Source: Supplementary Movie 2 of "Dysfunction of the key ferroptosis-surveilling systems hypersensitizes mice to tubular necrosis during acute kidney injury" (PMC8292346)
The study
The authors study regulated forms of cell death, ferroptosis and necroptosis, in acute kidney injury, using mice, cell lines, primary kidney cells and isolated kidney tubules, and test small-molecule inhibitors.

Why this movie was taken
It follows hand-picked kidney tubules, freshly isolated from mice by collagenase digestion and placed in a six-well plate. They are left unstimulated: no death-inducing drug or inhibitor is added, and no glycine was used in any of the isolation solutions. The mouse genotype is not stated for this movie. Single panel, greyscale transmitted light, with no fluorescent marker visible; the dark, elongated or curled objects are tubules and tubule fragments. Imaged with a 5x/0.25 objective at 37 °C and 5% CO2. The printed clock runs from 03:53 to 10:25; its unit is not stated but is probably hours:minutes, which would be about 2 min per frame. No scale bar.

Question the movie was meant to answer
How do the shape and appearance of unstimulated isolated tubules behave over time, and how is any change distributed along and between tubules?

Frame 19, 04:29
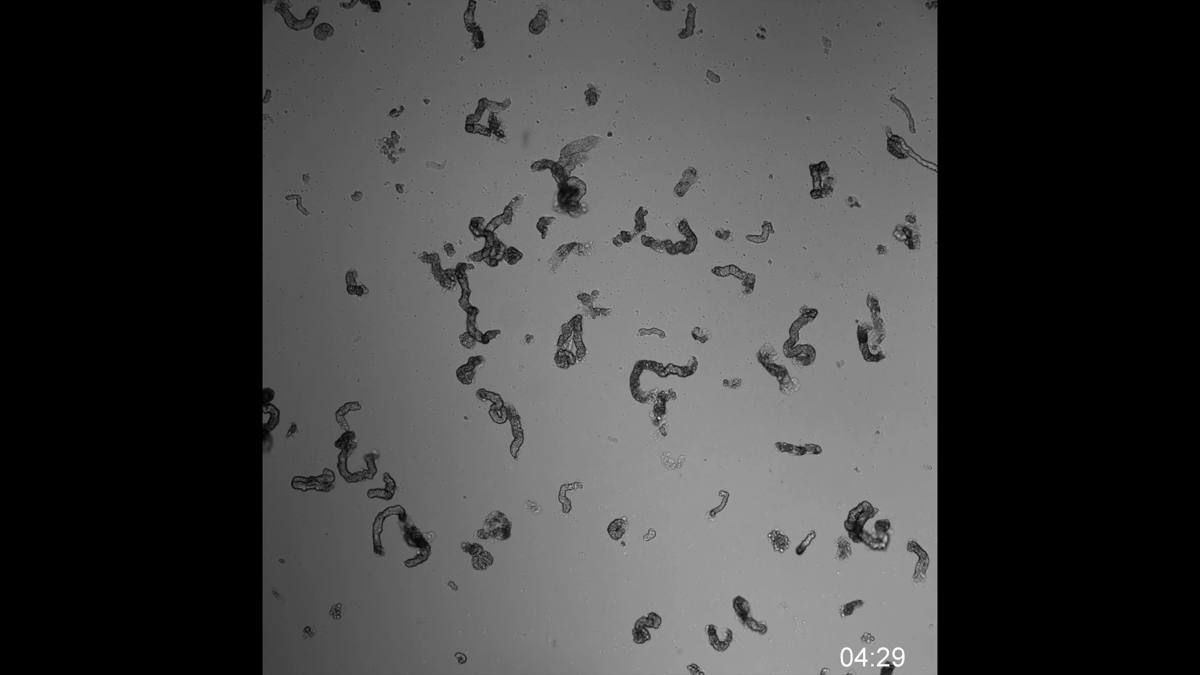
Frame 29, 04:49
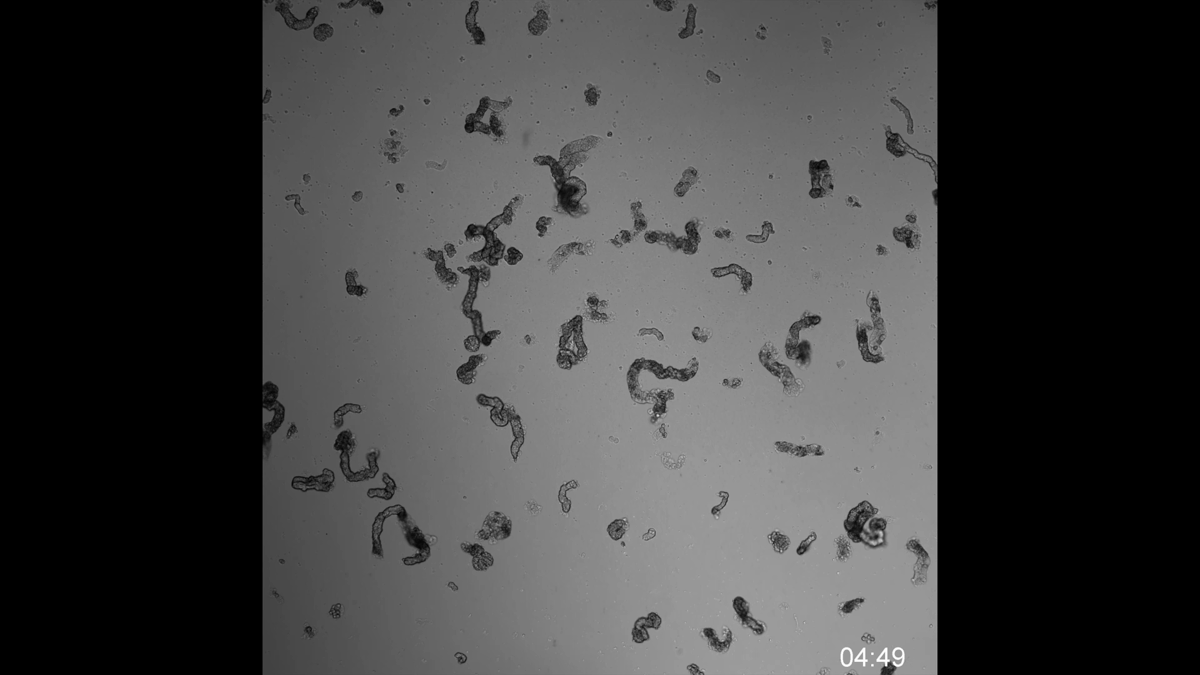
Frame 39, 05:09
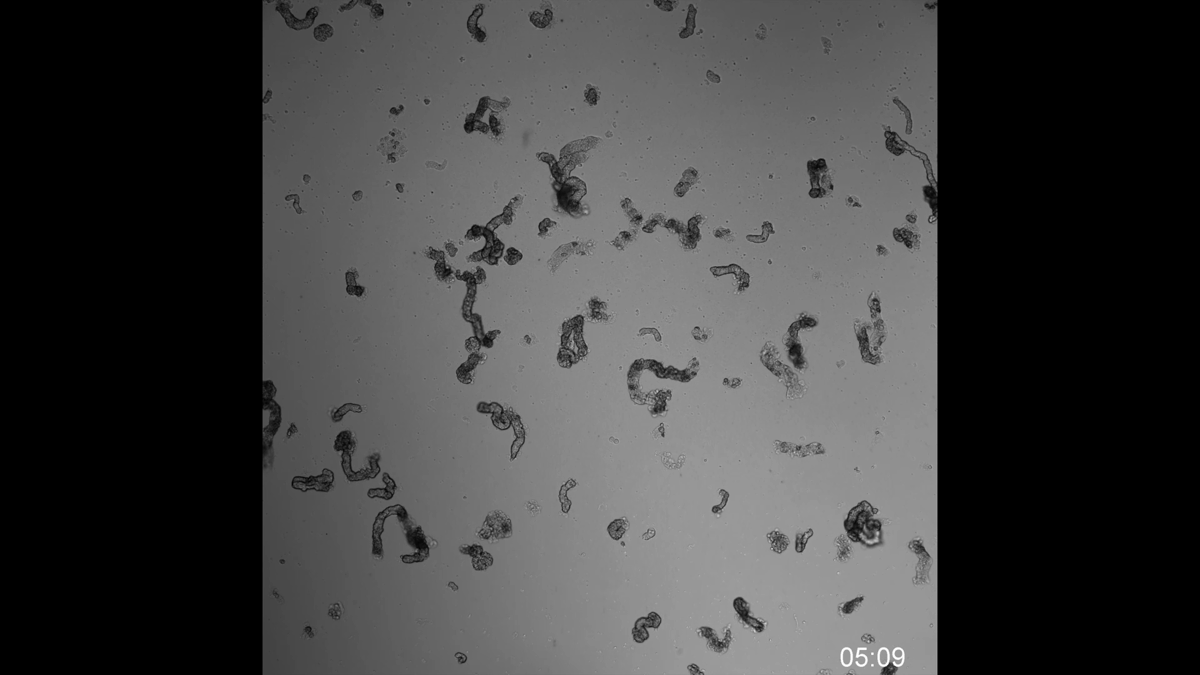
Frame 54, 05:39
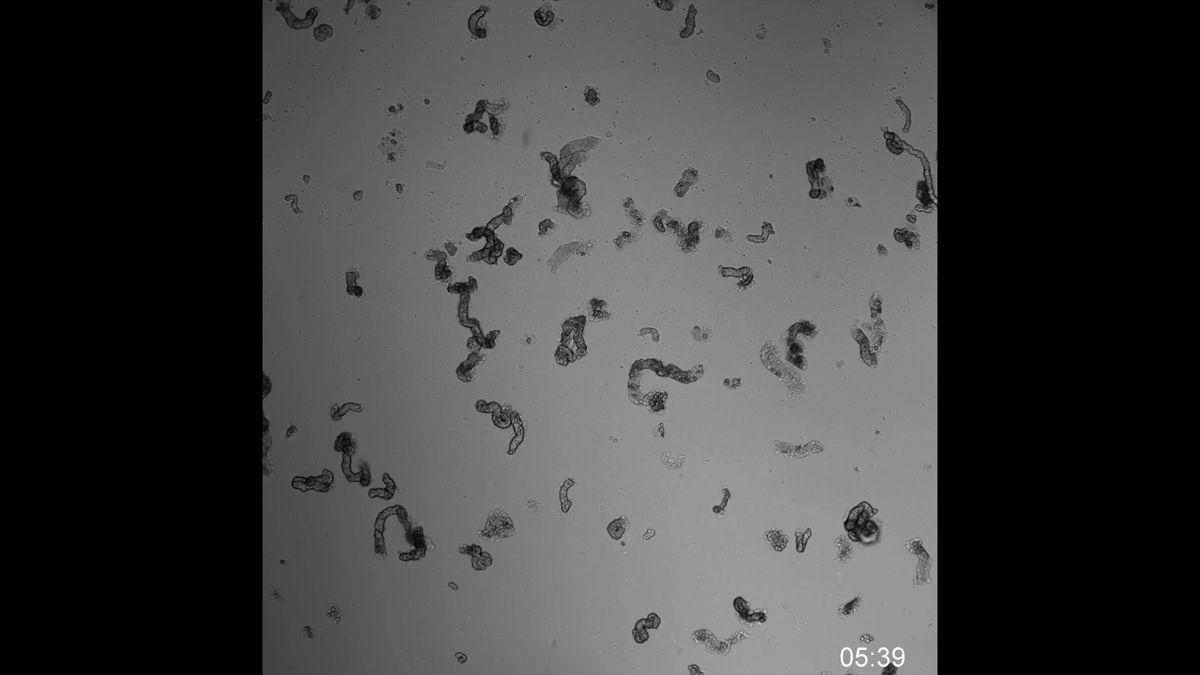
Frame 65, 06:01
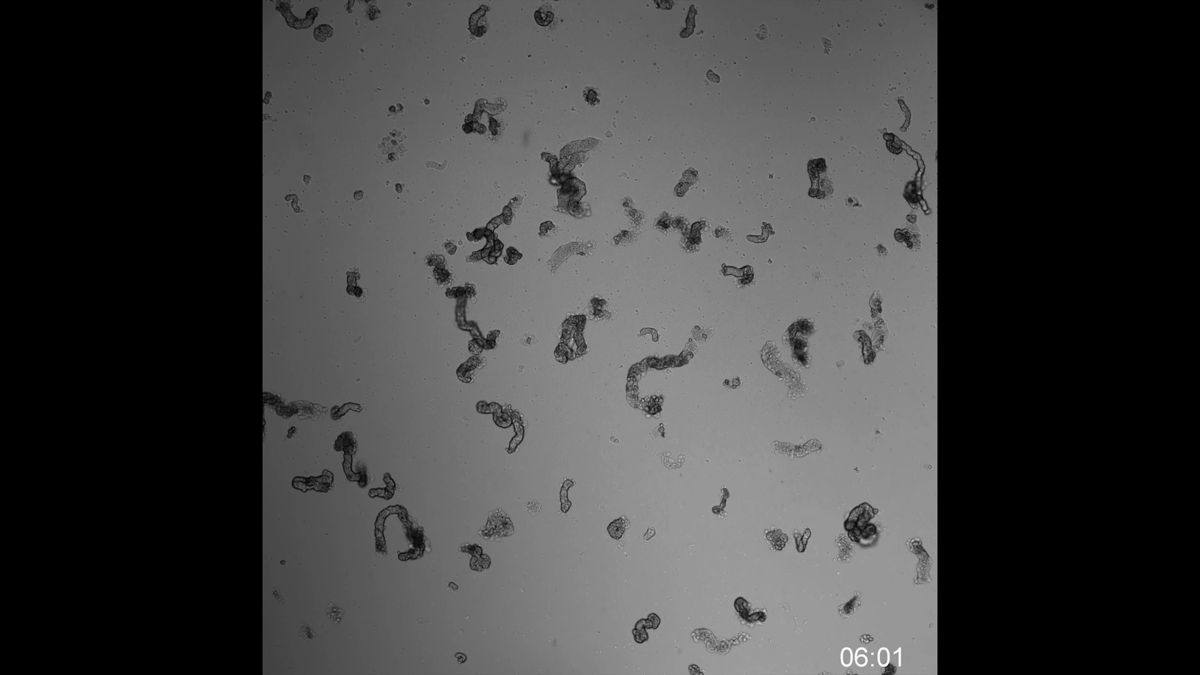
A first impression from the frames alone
Epithelium breaks down in discrete steps, with a border that holds for more than an hour. Frames: the upper arm pales as a unit between about 04:15 and 04:29 and the loss stops at the corner. The adjoining limb stays dense until about 05:47, then pales in turn, and the piece beyond the lower corner is still dark at the end. Established: ferroptosis can spread between cultured cells in membrane contact. Inference: if death spreads between joined cells, something at the border halts it for over an hour and then fails. The alternative is that each stretch has its own threshold, for example different nephron segments or antioxidant capacity. How spread stops inside a continuous epithelium is less studied than how it starts. The printed clock is assumed to be hours:minutes.

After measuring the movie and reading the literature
One kidney tubule pales in separate steps
In one isolated mouse kidney tubule, one stretch loses its dense look within minutes, the border beside it stays put for over an hour, the next stretch then pales within about 20 minutes, and the part beyond is still dark when the movie ends.

No test of cause is possible here: the movie has no marker of segment, membrane permeability or lipid peroxidation, and 2 min per frame is too slow to exclude a fast front. What follows is a description of one tubule, with explanations ranked only.

Freshly isolated kidney tubules die on their own in culture, and the source paper calls this a wave. In the bent tubule at upper left, loss of density comes in steps. The upper arm pales in frames 12-20 while the limb across the corner stays dense. The border then sits at 87.5 um from the tip, SD 1.7 um, through frames 22-58, or 72 min. The limb darkens, then pales around frame 62, 94 min after the arm. The elbow and lower corner stay dark to frame 198, with a slow late decline. Stable background, negligible shift and a sharp continuous outline rule out drift, focus and overlap at the upper corner. The elbow could be a fold or second fragment.

The full sequence was found in 1 of 3 traced tubules. The right-edge tubule keeps a dark top to the end, but its paling climbs gradually until about frame 40; the question-mark tubule is patchy. The short tubules pale from both ends inward. Step-and-hold is therefore not shown to be a rule.

Why the border held is open. Across the fitted range, both steps look nearly simultaneous, and a 5.5 um/min front added to the same data would have been detected. This favours stretches with different thresholds. But part of the limb pales in order at about 5 um/min, the end nearest the elbow pales last, and the values at the far end of the limb were disturbed by motion. A signal that stopped and resumed therefore remains a serious rival. So does mechanical failure at a bend, since tubules compact first and the neighbours gain density during step 1; they do not during step 2.

The opened control movie has no tubules. The paper shows other tubules from this movie, ending at 5:11 h, and reports no border or delay in what was read or shown. Confinement of death within nephron segments, and ferroptotic waves that halt at gaps, are already in print. The 2014 paper on synchronized tubular death could not be opened. What is left as new is a measured hold between two steps in one tubule wall: a new case of a known kind, cause unknown.

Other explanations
1. A spreading death signal stops at the corner and later resumes: about 30%. For: the adjacent stretch dies next; part of step 2 is ordered away from the border at about 5 um/min and the elbow end is last. Against: no overall front in the fitted range, which motion may have blurred.
2. Mechanical: the lining compacts, detaches or tears at bends: about 25%. For: the border is at a bend; limb and lower part darken and contract before step 2, and neighbours gain OD during step 1. Against: no OD gain next door in step 2; the border does not drift.
3. Overlap or focus: under 5% at the upper corner; about 25-30% for the separate question of whether the elbow is continuous with the limb.

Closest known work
Nearest opened: PMC8292346 (passages), the same movie, reported as wave-like, synchronized death; left as new are the stepwise sequence and the measured 72-94 min hold, in one tubule.
PMC11639682 (passages): ferroptotic waves at about 5.5 um/min that halt at wide gaps; low-PUFA or redox-monostable regions proposed as boundaries. Same: death stopping at a boundary. Differs: cultured cells and chick limb, no hold then failure in a continuous tubule in the passages read.
PMC13503882 (passages): review; kidney ferroptotic spread appears confined within nephron segments, boundaries an open question.
PMC10362041 (passages): intravital kidney, necrosis by segment, downstream injury over days.
PMC8809683 (passages): spontaneous death of isolated tubules, pooled LDH and stills.
PMC11947162 (abstract opening in search only): spread by membrane contact.
PMC4250130: could not be opened; it may contain a similar description.

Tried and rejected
Drift, repeated frames, background change: excluded. Overlap at the upper corner: rejected. Sliding of cells: rejected for step 2 only. Whole-field step-time map: contaminated by motion, not used for counts. Question-mark tubule: patchy, no clean border. Right-edge tubule: paling climbs from the lower end (frames 8-22) to about landmark 1.5 by frame 40, with a lone dark cell left at frames 23-30, so it is progressive and not block-synchronous; the dark top then lasts to 198 while contracting. Short tubules of Fig. 4E pale from both ends inward and leave scattered dark cells, which also speaks against a general block rule. Tubules that curl or clump could not be read.

